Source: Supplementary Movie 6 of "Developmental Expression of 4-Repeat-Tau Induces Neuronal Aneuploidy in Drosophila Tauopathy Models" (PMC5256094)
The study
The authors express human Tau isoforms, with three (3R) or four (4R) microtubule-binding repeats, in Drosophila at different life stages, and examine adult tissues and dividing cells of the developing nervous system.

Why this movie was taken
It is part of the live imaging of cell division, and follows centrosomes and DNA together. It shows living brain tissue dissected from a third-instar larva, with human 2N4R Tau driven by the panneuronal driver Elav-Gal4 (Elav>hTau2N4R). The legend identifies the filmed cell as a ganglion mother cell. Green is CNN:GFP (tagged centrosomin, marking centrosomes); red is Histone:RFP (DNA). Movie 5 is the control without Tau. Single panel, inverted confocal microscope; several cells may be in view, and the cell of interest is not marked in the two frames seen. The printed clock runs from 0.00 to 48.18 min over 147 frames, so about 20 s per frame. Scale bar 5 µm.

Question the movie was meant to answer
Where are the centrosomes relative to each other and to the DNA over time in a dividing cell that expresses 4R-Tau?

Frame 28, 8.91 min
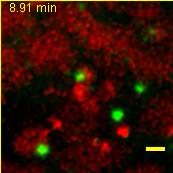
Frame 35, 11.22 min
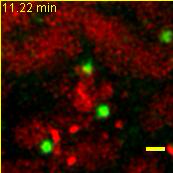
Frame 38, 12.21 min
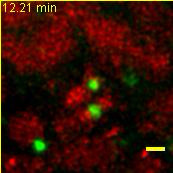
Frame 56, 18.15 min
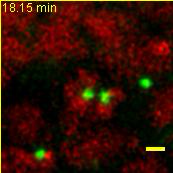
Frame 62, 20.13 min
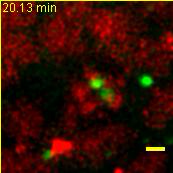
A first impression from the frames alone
Centrosomes separate in prophase, then the spindle repeatedly loses its pole spacing. Frames: the inferred pair is about 14 µm apart at 8.91 min with chromatin between. It closes to about 7 µm by 12.21 min and 2-6 µm at 18-23 min, reopens to 8-10.5 µm, and closes to about 3.5 µm at 35.64 min. Neighbouring nuclei and the third focus move much less. Knowledge: kinesin-5 loss classically gives poles that fail to separate, and excess human Tau is reported to inhibit kinesin-5. Inference: here early separation, which can use dynein or the cortex, seems intact, while the later outward force that maintains a bipolar spindle fails intermittently. A partial, reversible deficit fits better than a full motor block. The control cell dips only once, for 20 s. Tilt in depth and inferred pairing are the main weaknesses.

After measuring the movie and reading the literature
Tau-laden cell's spindle poles collapse and re-separate
In one fly brain cell loaded with human Tau, the two centrosomes move apart at first, then draw close and separate again before the cell divides, as the authors already report, although only one of the four apparent collapses can be told from the spindle tilting out of view.

A dividing cell must hold its two centrosomes on opposite sides of its chromosomes until they are pulled apart. In this one Tau-expressing larval brain cell that spacing is reached and then apparently lost.

The main weakness comes first: the movie gives no depth, so true distance cannot be measured. Projected distance and the brightness of the dimmer focus fall together (Spearman 0.80 and 0.73 in the first collapse and the reopening), and only 4 of 25 close frames have both foci bright. Tilt clearly contributes. Of four projected collapses, one passes the strict focus test and three pass a looser one.

The distances themselves agree with the first reader. They are 10-13 µm while chromatin is diffuse, peak at 18.6 µm at 7.6 min, fall with fluctuations to a median of 4-5 µm at about 16-22 min, and reopen from 4.4 to 11.5 µm in 2 min. During that reopening both foci are bright, and a fixed spindle would need about 10 µm of depth between two compact spots. I therefore think one collapse and reopening is real (0.75). Several true cycles are possible but not secured (0.45); the last closure, at 35.6 min, rests on a very dim spot. Drift and repeated frames do not explain the result.

The single control cell dips once, to 4.3 µm, as its chromatin condenses. It regains 9-12 µm, then holds 13.6-20 µm to anaphase. No other Tau movie carries a centrosome marker. By eye, two cells in Movie 3 look compact and later divide, while the circular figure in Movie 4 never recovers.

The paper already reports the finding. Its text says centrosomes separate as in wild type and then cycle between separation and collapse before anaphase. Figure 5C shows this cell with the same pair circled, and the movie legend agrees. Figure 4 counts about 70% monopolar spindles. The supplement pages viewed add driver expression and misaligned chromosomes but no centrosome motion.

The cause is untested. The paper cites a Tau-kinesin interaction and proposes altered microtubule flux. Tau resembles Klp61F loss in wing discs, but centrosomes there stay unseparated. Inhibiting Eg5 at metaphase collapses formed spindles in human cells. A partial kinesin-5 deficit is thus reasonable (0.35), no better than a general microtubule effect. All that remains beyond print is the untested contrast between failed separation and failed maintenance. Interest is low.

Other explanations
1. Tilt in depth of a spindle of constant length: about 0.2 as the whole story, about 0.85 as a contributor. For: Spearman 0.73-0.80, 21 of 25 close frames have a dimmer focus. Against: frames 69-75.
2. Tau acting on microtubule dynamics, flux or pole focusing and not on kinesin-5: about 0.4; the source proposes altered flux and shows one-pole-focused metaphases. Untested here.
3. Wrong pairing: about 0.05. Tracks are mostly continuous, the foci lie in one chromatin clump and the authors circle the same pair. Against me: B is lost after frame 111 and a neighbour's condensed chromatin appears at frames 116-122.
4. Long arrest or light stress relaxing the spindle: about 0.1; closing starts by 12-16 min, but one control lasting 16 min cannot exclude it.
5. Normal behaviour: one brief inward dip also occurs in the control (frames 10-11), so the single-frame dip at frame 39 counts for little.

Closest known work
Nearest: PMC5256094 (source, opened): same cell, finding and order of events; it also cites the Tau-kinesin link and proposes flux-driven collapse. Mine adds only distances and the focus caveat.
PMC4833329 (opened by passages): hTau excess gives monopolar spindles through Klp61F inhibition in wing discs, and monopolar spindles in neuroblasts. Differs: fixed stainings in the passages read, centrosomes described as unseparated.
PMC9393730 (opened by passages): Eg5 inhibition at metaphase collapses RPE-1 spindles; no Tau, no recovery cycles in the passages read.
PMC7311174 (abstract only, not opened): modelled large spindle-length fluctuations in fission yeast.
Left as new: only the untested contrast between failed maintenance here and failed separation in wing discs.

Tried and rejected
Drift and repeated frames as cause: rejected. Bleaching of B: rejected, it recovers to 250. Constant-length tilt as sole cause: unlikely for frames 69-75, not excluded for the other three projected collapses (frames 39, 82, 109). Multiple cycles under strict focus: not upheld, 1 of 4. Gaussian width as depth gauge: unreliable at saturation. First automatic control track failed; redone with anchors and checked by eye. Literature searches found nothing closer.

